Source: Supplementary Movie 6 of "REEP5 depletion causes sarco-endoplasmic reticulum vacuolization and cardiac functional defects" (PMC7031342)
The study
REEP5 is a membrane protein of the sarco-endoplasmic reticulum, the calcium-handling membrane network of muscle cells. The authors reduce or remove it in cultured mouse heart muscle cells, in mice and in zebrafish embryos, and examine the cells and the hearts.

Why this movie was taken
It belongs to a dose series in which zebrafish embryos were injected at the one-cell stage with Cas9 and one, two or three times a base amount of guide RNA against reep5 (exon 3). This embryo received the highest dose, 3X, and is an injected (F0) animal, not a germline mutant line. It was filmed alive at 96 hours post fertilization. The paper's movies are bright-field, taken on a Zeiss AXIO Zoom V16 at x63; no fluorescent marker is described for this one, so colours report no label. Single panel, 122 frames; no clock or scale bar is seen in the first and last frames, and the frame interval and viewing direction are not stated. Control embryos are in separate movies.

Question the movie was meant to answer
How do the atrium and ventricle of the heart move in an embryo given this dose, in rate, rhythm and relation to each other?

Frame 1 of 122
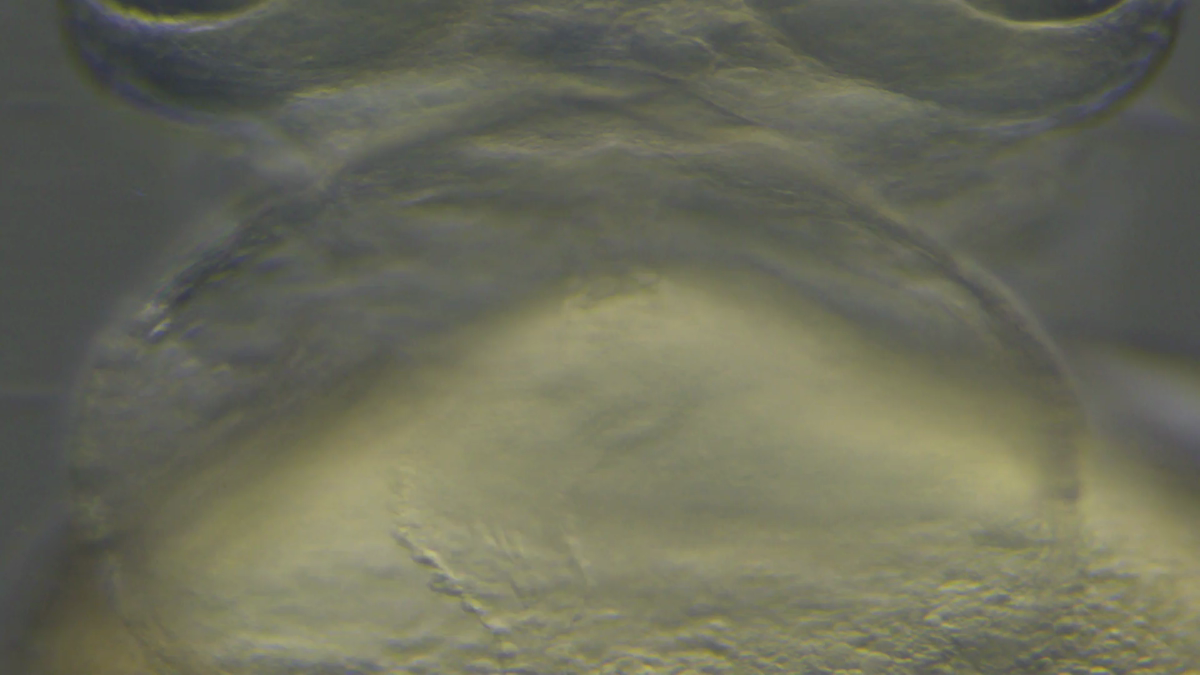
This is the heart region of a living 96-hour zebrafish embryo, framed by the two eyes in front and the yolk behind. In a normal larva, blood from the veins enters the thin-walled atrium, which contracts and fills the more muscular ventricle. After a short delay at the atrioventricular canal, the ventricle ejects through the outflow tract toward the gills, giving one ventricular beat per atrial beat, usually two to three per second. Each beat depends on calcium entering the muscle cells and, to a degree that varies with species and stage, being released from and pumped back into the sarco-endoplasmic reticulum. REEP5 is thought to help shape that membrane, so its loss could weaken contraction or disturb rhythm. Cells in an injected F0 animal probably carry a mosaic of edits.

The pericardial cavity already looks badly swollen: a thin-walled, rounded sac spans nearly the distance between the eyes, with much clear space inside. This suggests fluid accumulation from poor circulation, though high-dose injection toxicity or off-target damage could also cause it. No compact, looped heart stands out; fine folds and a beaded edge over the yolk may be chamber wall, but I cannot assign atrium or ventricle yet. One frame cannot show beating.

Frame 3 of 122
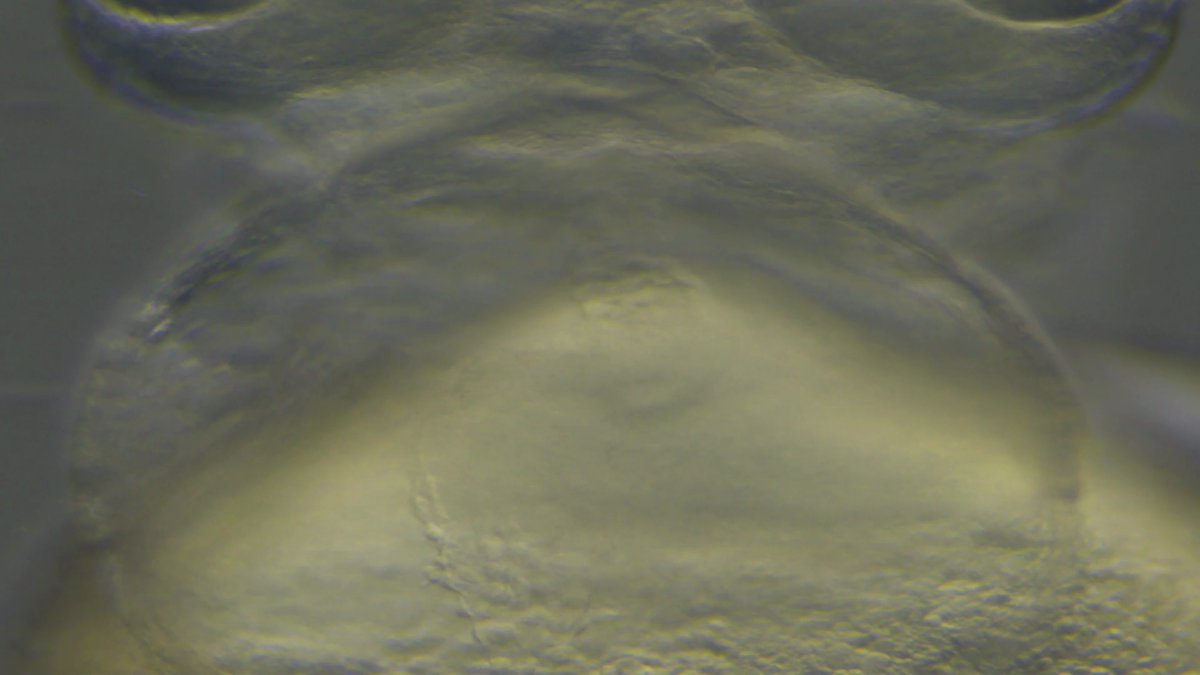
The heart is beating: tissue over the yolk moves while the eyes and the outer pericardial wall stay still, so this is local muscle motion rather than a body twitch. The moving tissue outlines the heart itself. A broad segment over the yolk leads without a gap into a smaller, rounded segment at the front of the yolk, toward the head. By position these are probably atrium and ventricle, since venous blood enters on the yolk side. The beaded edge, probably a row of atrial wall cells seen edge-on, swings inward by roughly a seventh of its segment's width and stands more upright, blurring in the step between.

The front segment moves with it. A faint curved shadow at its tail-side border shifts headward from the first step, whereas the patch at its front edge moves clearly only in the second. That lag might reflect sequential chamber activation, but passive tugging would look similar. Shadow and patch draw closer together, so this swing does not visibly fill the front segment. Contraction has therefore not been abolished at this dose, but rate and coupling need full cycles.

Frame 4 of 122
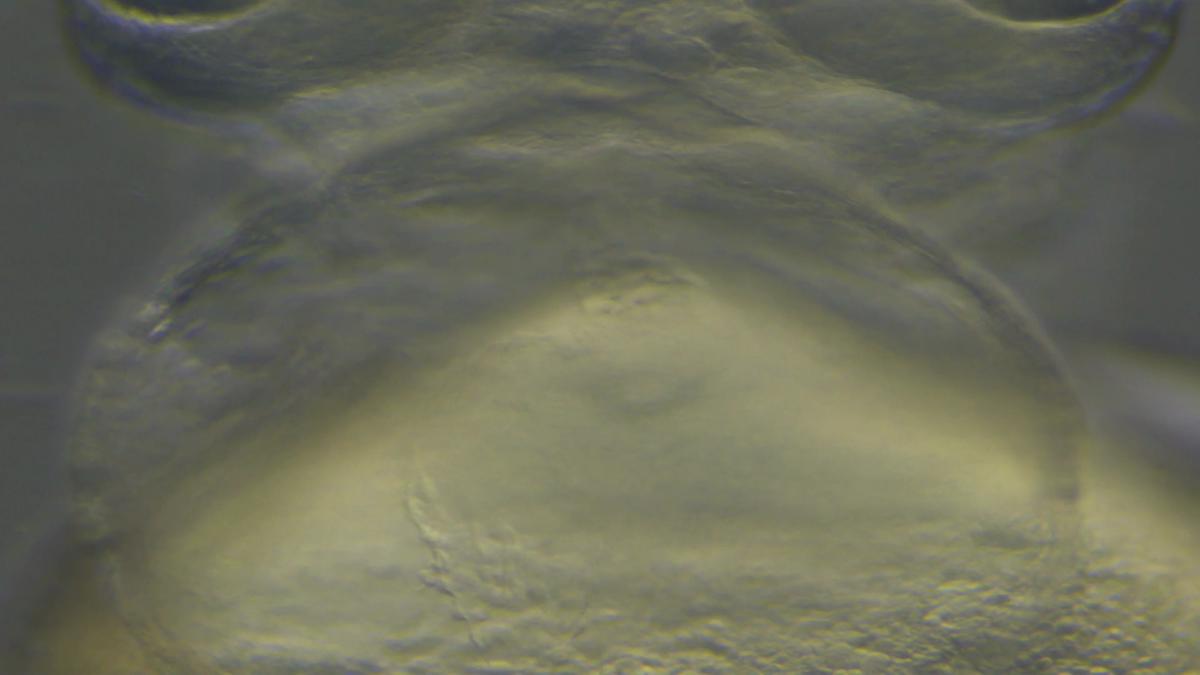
The presumed atrial wall has stopped moving inward and begun to swing back, which suggests that its muscle is starting to relax and the chamber is refilling. The whole visible length of the beaded edge drifts outward, away from the midline, the lower part over the yolk about as far as the free upper part, so the wall is not simply hinged at its lower end. The rebound is smaller than the inward swing, so recovery is only partial. In heart muscle, relaxation follows when calcium is pumped back into the sarcoplasmic reticulum and out of the cell, but wall motion alone cannot show how well that works here. Elastic recoil or incoming blood could also push the wall out.

The front segment, the presumed ventricle, does not reverse with it: the patch at its front edge sharpens and shifts slightly headward, its tail-side shadow creeps the same way, and fine texture appears along the border that joins it to the atrium. It stays narrowed while the atrial wall lets go. That could be a later contraction of its own, or passive pulling still acting on it; this step cannot tell the two apart.

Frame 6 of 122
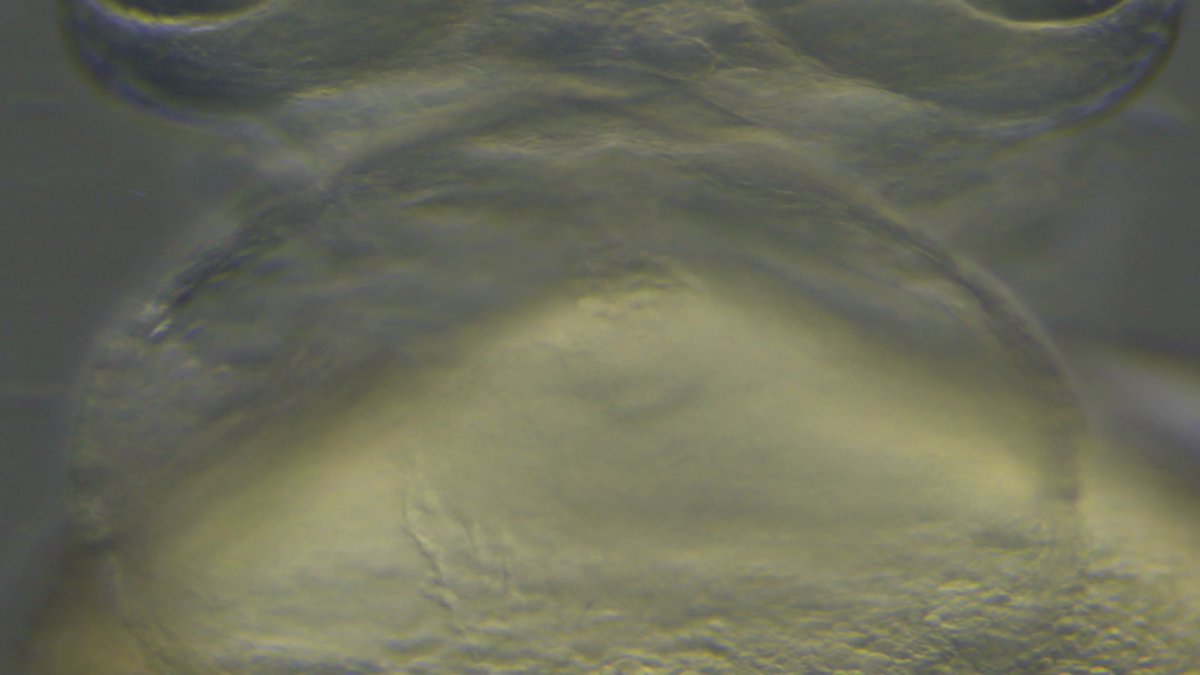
The presumed atrial wall keeps relaxing, and more slowly than it contracted: the inward swing blurred within one step, whereas over these two steps the beaded edge drifts outward and slightly tailward by only about a third of that distance, staying in focus. The folds on its midline side spread and new creases appear between them, as expected if a thin wall is being unloaded and refilled. Slow relaxation follows the time muscle needs to clear calcium and detach its cross-bridges, but filling pressure and recoil also set this speed, so it is not evidence of a REEP5-related calcium defect without controls.

The front segment holds its narrowed shape for one more step and then reverses: the patch softens and settles tailward, and the shadow at its other border starts back in the same step, about two steps after the atrial wall began to return. That order fits a later-activated ventricle, though a delayed passive release remains possible. The pericardial wall stays still and swollen. No second inward swing has started, so rate and rhythm remain unknown.

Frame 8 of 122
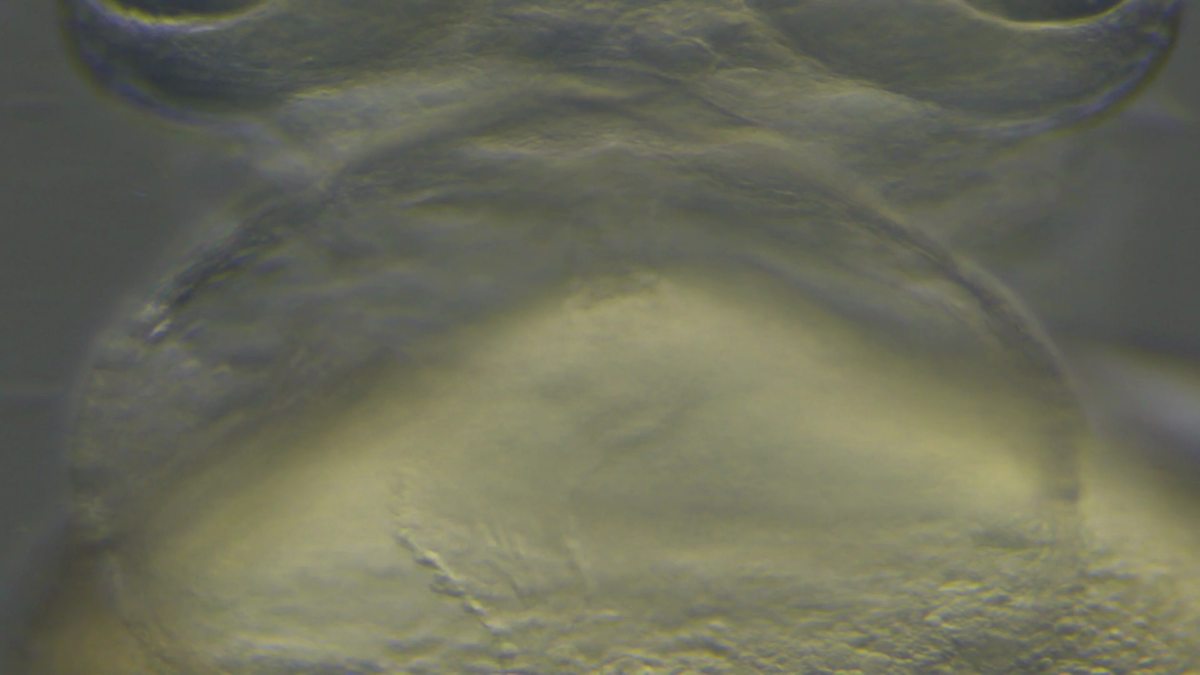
Two things happen at once: the upper part of the presumed atrium finishes filling while its venous end appears to start the next contraction. The free upper wall drifts further outward, reaching the posture it had before the first inward swing. The lower wall, which had been moving outward too, instead jumps inward in the last step by nearly as much as the upper wall did in the first beat. The edge therefore ends up lying obliquely over the yolk, and finer folds fan out on its midline side. This opposite motion of the two ends fits a contraction that begins where venous blood enters, near the normal pacemaker, and has not yet reached the upper wall. The chamber tilting through the focal plane could add to it, since the edge blurs in the intermediate step.

The front segment meanwhile goes through most of its return: the tail-side shadow slides tailward and the patch flattens and follows, so the segment widens again while the upper atrial wall is still moving out. A first cycle is now nearly complete, about seven frames long, but rhythm needs more beats.

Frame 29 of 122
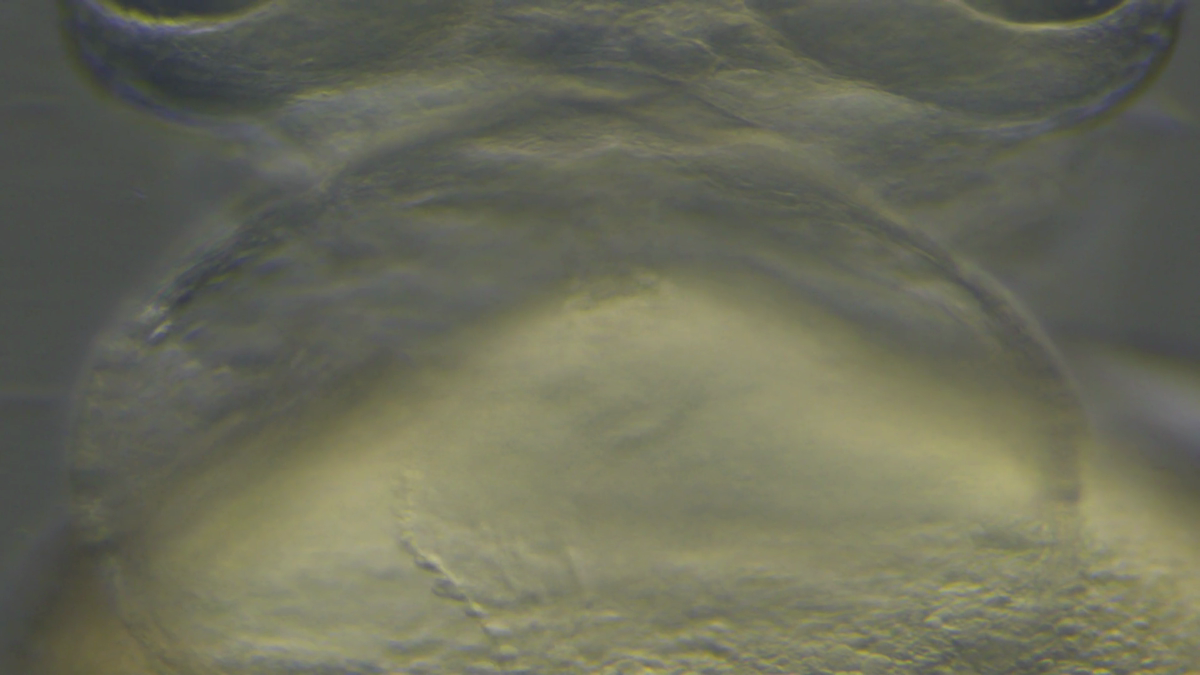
The heart is now beating repeatedly and regularly: three further beats follow at seven-frame intervals, and the presumed atrial wall again lies oblique over the yolk. In this posture the upper wall is at its most outward while the lower wall has already moved in, so a new contraction is starting at the venous end. Steady timing suggests a working pacemaker; zebrafish embryonic hearts start each beat in the inflow region (PMC3473062). With no frame interval, I cannot give beats per minute.

The sequence also repeats: the lower wall moves in, the upper wall follows one step later, and the wall then drifts outward over about five steps. The front segment begins to move with the upper wall, is displaced most in the next step, stays displaced longer, then settles. One front movement per atrial beat would fit one-to-one chamber coupling, but a passive pull is not excluded. The late blur recurs at the same phase, so it belongs to the beat rather than to chance focus drift. The pericardial swelling is unchanged.

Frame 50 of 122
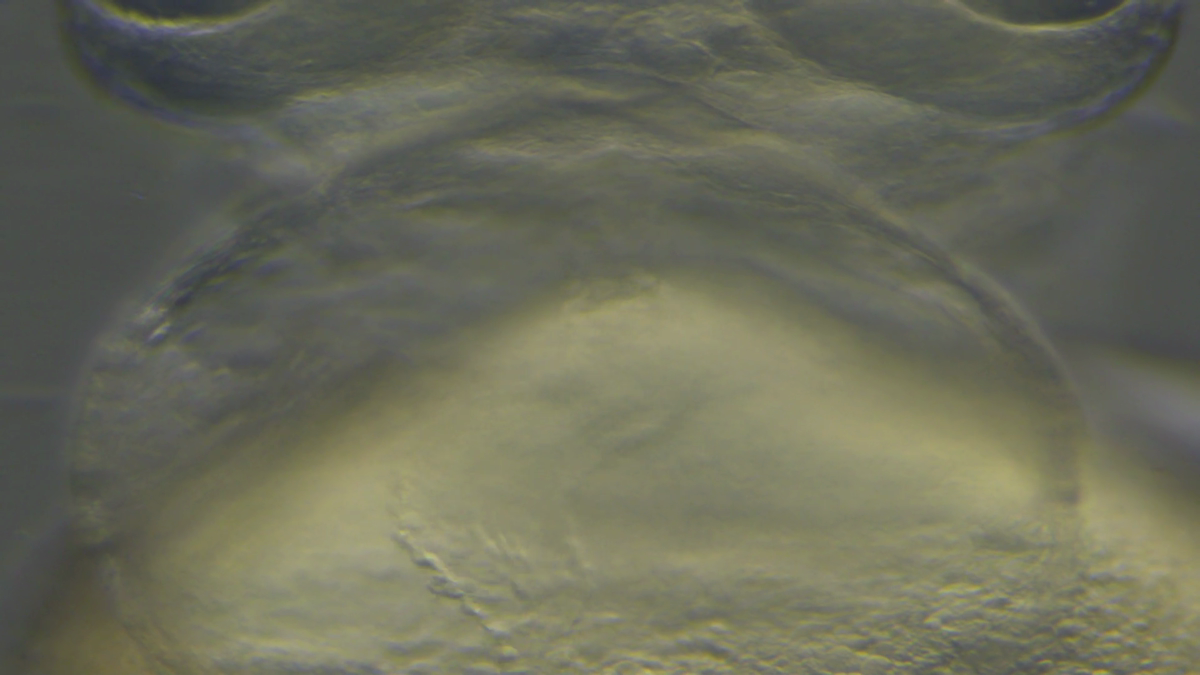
The heart keeps a steady rhythm at this dose: three more beats follow at seven-frame intervals, with no slowing, pause or dropped beat, and the presumed atrium is again in its oblique posture with the venous end already moving in. The small difference in the creases beside the wall could come from catching the beat at a slightly different phase.

The presumed ventricle does not show the usual sequence of filling and then emptying. Its tail-side shadow starts headward in the same step as the upper atrial wall swings in, and the patch at its front edge is clearly displaced a step later. Because the shadow travels further than the patch, the two borders approach and the segment narrows by only about 5 to 9 percent. It widens again as the atrium refills. A working ventricle should swell as the atrium empties and shrink afterwards; none of that alternation is visible. This fits a segment mostly tugged by the atrium, or one contracting weakly and almost together with it. Regular timing therefore does not establish effective atrioventricular coupling, or how much blood is pumped. The swollen pericardium is unchanged.

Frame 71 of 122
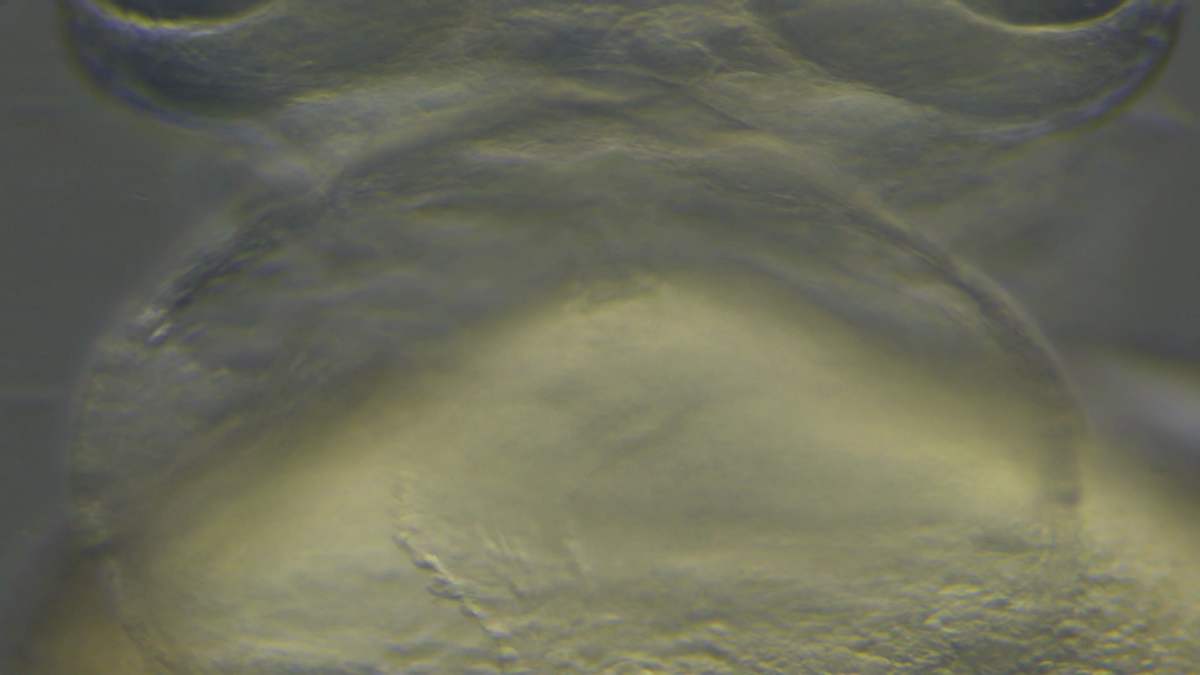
The heart is still beating at an unchanged pace: three more beats take seven frames each, so neither the pacemaker rhythm nor the size of the wall swing shows drift or fatigue. The swollen pericardium is also unchanged.

The latest beat shows how lopsided each atrial cycle is. The upper wall swings inward within one step, then drifts outward a little in every frame, with a larger shift near the end as the venous end starts the next beat. The slow part could reflect gradual calcium clearance, slow filling or passive recoil. The front segment behaves differently: once displaced it stays put for about three frames, then lets go and returns within about three, while the atrial wall is still moving out. A held position could mean sustained contraction of the presumed ventricle, or a pull that is released only when the atrium has refilled enough. A fine line briefly runs from the patch along the yolk border; it lies on the edge of the moving tissue and is probably the outer wall joining the two segments. I see no second, independent rhythm, but blood output remains unresolved.

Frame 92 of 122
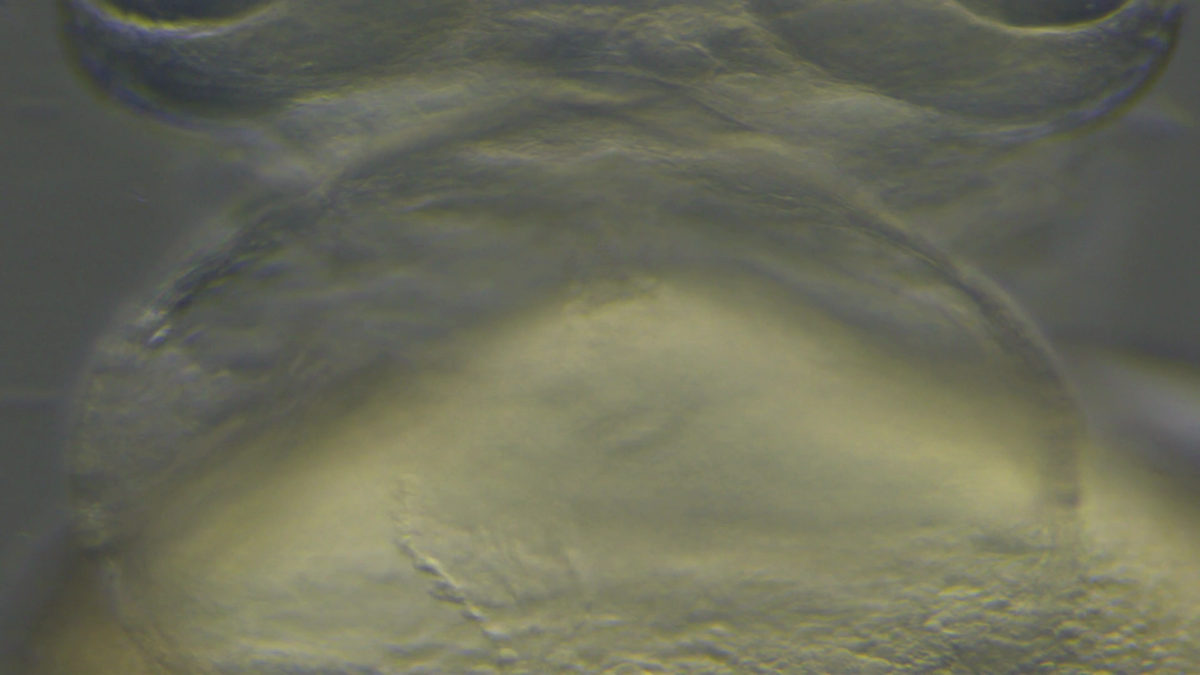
The heart keeps its beat without visible change: the presumed atrium returns to nearly the same oblique posture, and the latest three beats again take seven frames each. Matching postures now span 84 frames, or twelve beats, and no beat is missing or early by as much as a frame. Such regularity argues for a stable pacemaker and against progressive slowing or fatigue.

The contraction pattern also repeats. The beaded upper wall blurs inward and then drifts steadily outward, while the front segment is held near its greatest displacement for about three frames before it softens and returns. The front segment moves just as far in these beats as in the first ones, once per atrial beat, so I see no alternation of strong and weak beats and no blocked beat. The fine line beside the patch reappears in the same phase, so it is probably a real chamber surface tensed or moved into focus by each contraction. The presumed ventricle still does not visibly fill before it narrows. With no blood cells I can track, output remains unknown; the pericardium stays swollen.

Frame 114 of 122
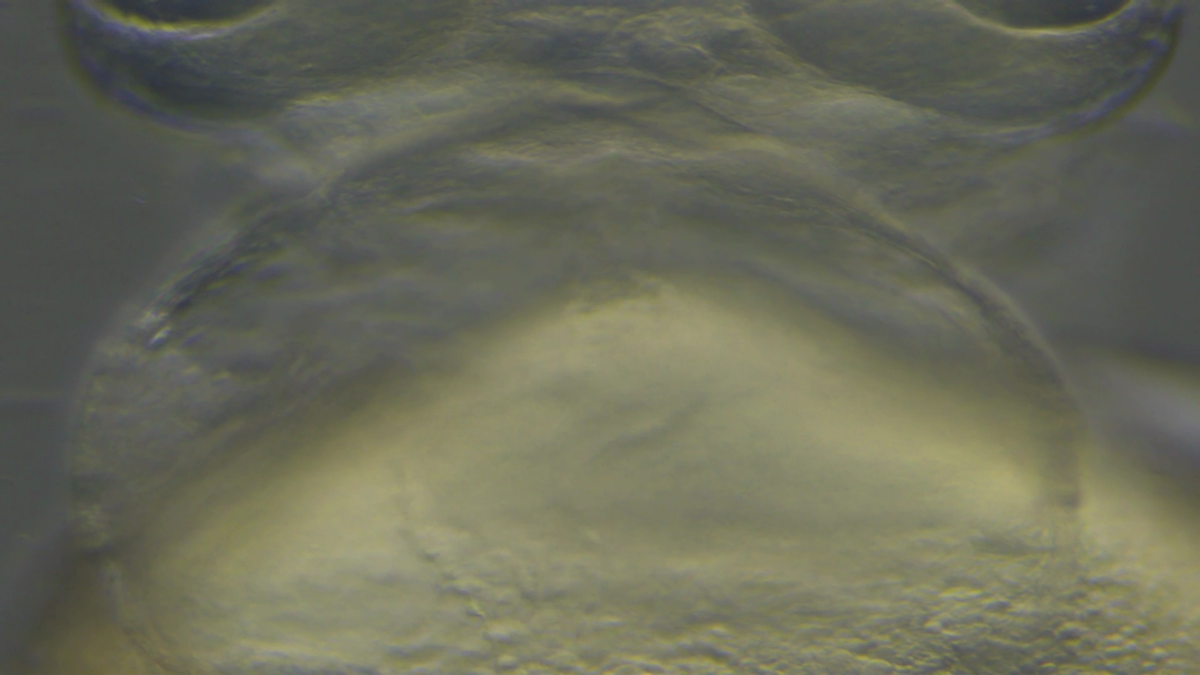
The heart is at the start of another contraction: the upper wall of the presumed atrium has just left its outward posture and its beaded edge is blurred, while the patch at the front of the yolk has barely moved. The contrast with the previous note is therefore one of beat phase, not failing motion. One frame earlier the wall was back in its oblique posture, three seven-frame beats after the last match. Matched postures now span 105 frames, fifteen beats, with no visible drift in pace or swing.

The order within the beat is fixed. The venous end moves in first, the upper atrial wall and the shadow at the tail side of the front segment start next, and the patch at the front edge moves last. This fits activation or force spreading from the venous side toward the head, but one contracting chamber pulling on its neighbour would give it too. Atrial rhythm thus looks regular despite the swollen pericardium. That leaves weak pumping, malformation, leakage or a poorly contracting ventricle as possible reasons for the swelling; a regular atrium alone does not exclude conduction block.

